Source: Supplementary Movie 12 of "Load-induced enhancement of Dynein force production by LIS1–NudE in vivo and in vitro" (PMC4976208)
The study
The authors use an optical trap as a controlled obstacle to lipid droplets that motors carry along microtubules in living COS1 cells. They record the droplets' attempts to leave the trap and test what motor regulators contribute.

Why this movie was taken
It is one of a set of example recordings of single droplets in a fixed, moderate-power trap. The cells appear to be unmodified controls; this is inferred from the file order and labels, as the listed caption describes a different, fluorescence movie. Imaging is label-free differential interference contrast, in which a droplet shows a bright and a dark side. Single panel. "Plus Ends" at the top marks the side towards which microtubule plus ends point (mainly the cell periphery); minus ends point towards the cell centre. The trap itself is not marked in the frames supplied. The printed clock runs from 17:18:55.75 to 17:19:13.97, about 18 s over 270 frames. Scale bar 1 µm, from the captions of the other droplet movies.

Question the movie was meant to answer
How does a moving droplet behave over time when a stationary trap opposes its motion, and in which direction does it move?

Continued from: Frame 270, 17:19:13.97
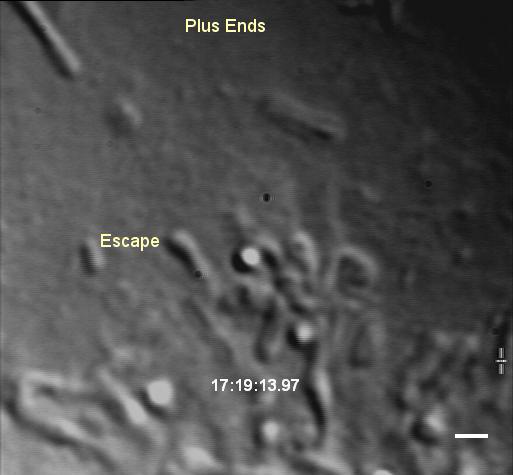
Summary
In this COS1 cell, lipid droplets and vesicles are moved along microtubules, from other work mainly by kinesin-1 outward and dynein inward. At 55.75–56.69, the outermost droplet ran about 0.75 µm plus-ward while the next droplet inward was pinned, probably in the trap. A stage step of about 4 µm, settled by 56.95, then put the outermost droplet in that same place, and the pinned one, freed, began to move.

From about 57 to 12.0, the trapped droplet stayed within about 0.1 µm. It slipped 0.1 µm minus-ward and sprang back (57.95–58.34), was quiet for about 9 s, and leaned 0.03–0.05 µm plus-ward twice (07.7–08.7 and from 09.8). Meanwhile a small vesicle paused, reversed (03.4–03.9) and ran again, and another cargo reached about 3 µm/s, so tracks and motors worked nearby. From about 11.9 the trapped droplet left minus-ward, reaching about 1.4–1.5 µm before slipping back 0.3 µm, probably by dynein.

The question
Partly answered. Under the stationary trap, this droplet's behaviour changed with time: a brief minus-ward excursion that failed, a long quiet, slight plus-ward leans, then a minus-ward pull that held near 0.05 µm for about 0.3 s before breaking out (12.17–13.09, labelled "Escape" from 12.50). The exit was opposite to its earlier plus-end run. In the same laboratory's later work, dynein-driven droplets in these cells pull harder and longer with successive attempts (PMC6335402); the short slip followed by a sustained pull fits that, but two events in one film cannot show it. Whether load caused the reversal is also open, since neighbouring cargo paused and reversed too. The film does not show force or which motors act, and the rod beside the droplet moved with the first slip.

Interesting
1. The trapped droplet changed from a slight plus-ward lean to a minus-ward pull just before it escaped. Another escape recording from this set shows a similar order: a plus-ward lean that snapped back and, later, a minus-ward shelf about 0.1 µm out before exit. A kinesin letting go may free dynein to win, or dyneins may engage together. The movements are clear, the cause uncertain. High-speed tracking with trap calibration, repeated after acute dynein or kinesin inhibition, would show which motor matters.

2. Peripheral cargo moved minus-ward in bursts near 3 µm/s between halts (e.g. 02.22–03.01). Low drag, motor teams or sliding microtubules could explain this. I am fairly sure of the bursts, not of dynein. Labelled microtubules, tracked with cargo during dynein inhibition, would test it.

3. A bright body jumped about 1.1 µm along a narrow organelle, overshot, slipped back (by 13.09), then slid off its tip (by 13.97). This could mean a transient tether or merely crowding; confidence is low. Imaging lipid, mitochondrial and ER markers together, in depth, would distinguish contact from overlap.

